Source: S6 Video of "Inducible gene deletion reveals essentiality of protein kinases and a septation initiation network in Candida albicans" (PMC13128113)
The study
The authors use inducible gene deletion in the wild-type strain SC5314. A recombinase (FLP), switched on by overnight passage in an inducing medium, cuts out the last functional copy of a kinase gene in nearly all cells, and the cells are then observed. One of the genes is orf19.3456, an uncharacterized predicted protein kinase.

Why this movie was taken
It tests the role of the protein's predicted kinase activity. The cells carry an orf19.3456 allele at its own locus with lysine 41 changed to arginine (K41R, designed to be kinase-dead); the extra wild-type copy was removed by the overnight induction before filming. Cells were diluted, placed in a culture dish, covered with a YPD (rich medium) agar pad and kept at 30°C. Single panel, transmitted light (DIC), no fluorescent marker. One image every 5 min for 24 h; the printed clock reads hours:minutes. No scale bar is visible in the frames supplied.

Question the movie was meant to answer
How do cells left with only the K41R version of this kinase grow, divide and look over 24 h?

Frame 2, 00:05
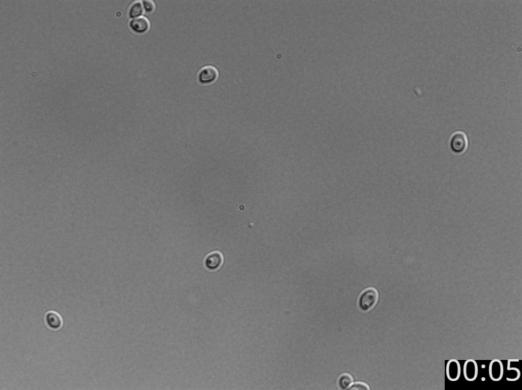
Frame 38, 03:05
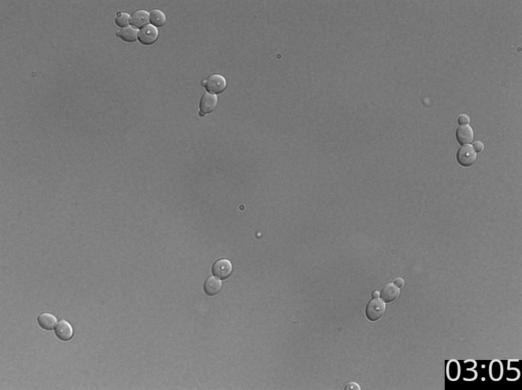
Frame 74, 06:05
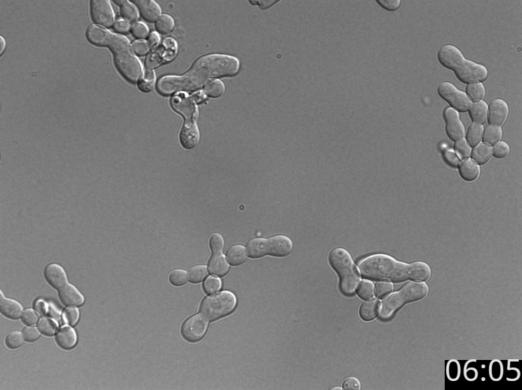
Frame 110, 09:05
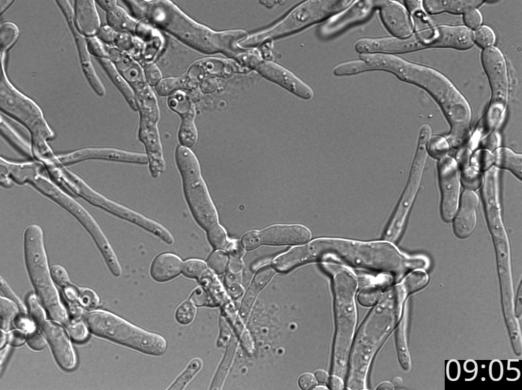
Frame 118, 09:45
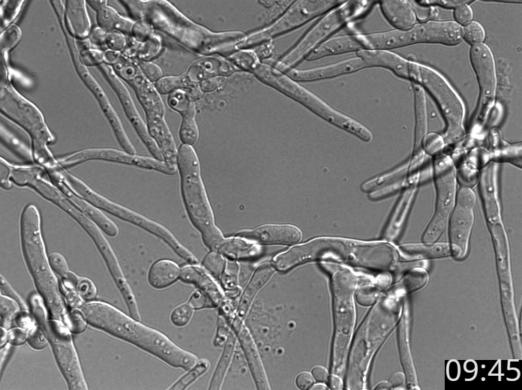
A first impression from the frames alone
The broad neck may be present at bud emergence, which would put the first defect at the bud neck rather than at mitotic exit. Seen: at 04:05 new buds in the right-hand group sit on visibly pinched necks. At 04:45 one daughter carries a pointed, cone-like outgrowth with little constriction, and by 05:25 that branch is a broad-waisted dumbbell. Established: a narrow neck depends on septin ring assembly around budding time, whereas a pure mitotic-exit block should leave a large bud on a neck that formed normally. Inference: if necks are wide from the start, the kinase may act on septins or early neck building, and the Cdc15 comparison in the notes would be incomplete. If necks start narrow and later widen, ring maintenance or wall reinforcement would be implicated instead.

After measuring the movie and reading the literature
Undivided yeast cells may sprout wide-necked buds
In yeast losing this kinase, the broad-based outgrowth appeared in all 12 scored mother-bud pairs whose mother had stopped budding (7 in this movie, 5 in the deletion movie), while pairs whose mother kept budding mostly made normal narrow necks, which suggests, but does not prove, that the broad ones come from pairs that failed to divide.

Yeast buds normally sit on a narrow neck set by a septin ring. The first reader suspected that cells with only kinase-dead orf19.3456 make wide necks from the start, placing the first defect at the neck and not at the end of mitosis. What S6 cannot test comes first: it has no septin, nuclear or membrane marker, so every statement about cause is inference.

The broad base is real in 7 of 16 scored K41R outgrowths and 5 of 8 in the deletion movie. Buds made around 03:00 are spheres on tight necks; from about 03:50 several outgrowths appear as cones and become dumbbells. The reader's own example is a poor one: within two frames it is a round bud on a pinched neck.

What distinguishes broad from narrow is the mother. Where she stayed silent, 12 of 12 outgrowths were broad. Where she rebudded, 9 of 12 were clearly narrow, 2 intermediate and 1 ambiguous. Measured necks were 14.0±2.7 and 9.9±2.2 px (p=0.0013; p=0.0095 without poor traces), against 9.4±0.8 px for earlier buds. Scoring was unblinded, widths overlap, related units inflate significance, and one silent call has short follow-up. One unscored deletion unit looked narrow or intermediate beside a mother silent for eight frames.

The simplest reading is that the previous division failed. That bud was built on a normal neck, but the pair then acts as one unit, sprouting from the bud 50-60 min after it emerged, as narrow-necked sisters do. S10 fits: buds already present keep narrow necks, and one early unit then sprouts broadly from the bud. Two of three Dbf2-depleted pairs fit; the third seems to grow from both cells. A K41R mother also grew late while carrying a bud, and broad units later grow at second sites. In the Elm1-like mutant, early necks are narrow and most mothers rebud, though one stayed silent.

So the observation partly stands, but the broad neck is probably (about 65%) a consequence of failed division. A separate septin role is not excluded: the paper reports early Cdc3 mislocalisation, while Fig 7C at 4 h seems to show septins mostly at old constrictions.

The paper reports hyphae arising from buds larger than their mothers, missing septa and septin disorder. I found no neck widths or mother silence in it; S7 Fig shows K41R only from 7 h. The nearest known result is Cdc15 depletion: filaments only from large-budded cells, septins left at the original neck (PMC5995815). What remains new is the unit-by-unit link between a broad base and a silent mother.

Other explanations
1. PRIMARY SEPTIN/NECK-BUILDING DEFECT (the reader's), about 18%. For: broad at emergence; Cdc3 reported mislocalised soon after depletion. Against: does not by itself predict the silent mother (12 of 12); narrow and broad outgrowths appear minutes apart in related units; the Elm1-like deletion, which disorganises septins, leaves early necks narrow in the colonies followed. A separate septin role acting together with failed division is not excluded. Needed: Cdc3-GFP time course at emergence; not available.

2. LATE-MITOTIC ARREST WITH RENEWED TIP GROWTH, as in Cdc15 depletion. A variant of the best explanation, inside the 65% and about half of it. Timing at the next budding leans slightly to a new cycle; extended nuclear masses reported by the paper lean to delayed mitosis. Needed: nuclear marker.

3. NECK STARTS NARROW THEN WIDENS, about 7%. Against: broad within one or two frames. A narrow phase shorter than 5-10 min is not excluded.

4. SEGMENTATION OR SCORING BIAS, about 5%. Same unblinded observer scored neck and mother. Against: contrast survives removal of bad traces.

5. VARIATION OR CROWDING silencing mothers, about 5%. Against: crowded wild-type mothers rebud.

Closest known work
NEAREST, opened: PMC5995815 (passages), C. albicans Cdc15 depletion. Filaments exclusively from large-budded cells; two nuclei, hyper-extended spindle; one continuous compartment; Cdc3-GFP only at the original neck. Same: outgrowth from an undivided mother-bud unit with a normal first neck. Left as new here: neck width at emergence, the unit-by-unit link between broad base and silent mother (12 of 12), and its on-schedule timing, in Sid1-like kinase loss.

PMC9105162 (passages), Ogataea polymorpha Hcd2 depletion: chains of bodies with often continuous cytoplasm. Differs: species, kinase, no neck measure found.

Search results only, not opened: PMC10120774 (rebudding without cytokinesis in S. cerevisiae), PMC6193047 (MEN displaces septins from the division site). Tem1 and Dbf2 knock-down papers known only through citing text.

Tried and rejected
A gradient-threshold mask outlined cells too loosely for necks. The first edge tracer failed on the smallest buds and bright halos; a smoother tracer with jittered axes replaced it but still finds no minimum on four broad outgrowths (three beyond 17 px length) and fails on one wild-type bud. That broad outgrowths come early was rejected: intervals match. S3 was opened expecting wide necks; early necks were narrow. The reader's example branch was rejected as a broad-neck case. Scoring was unblinded; overlapping later cells were not scored. S4 and S11 controls were not opened.

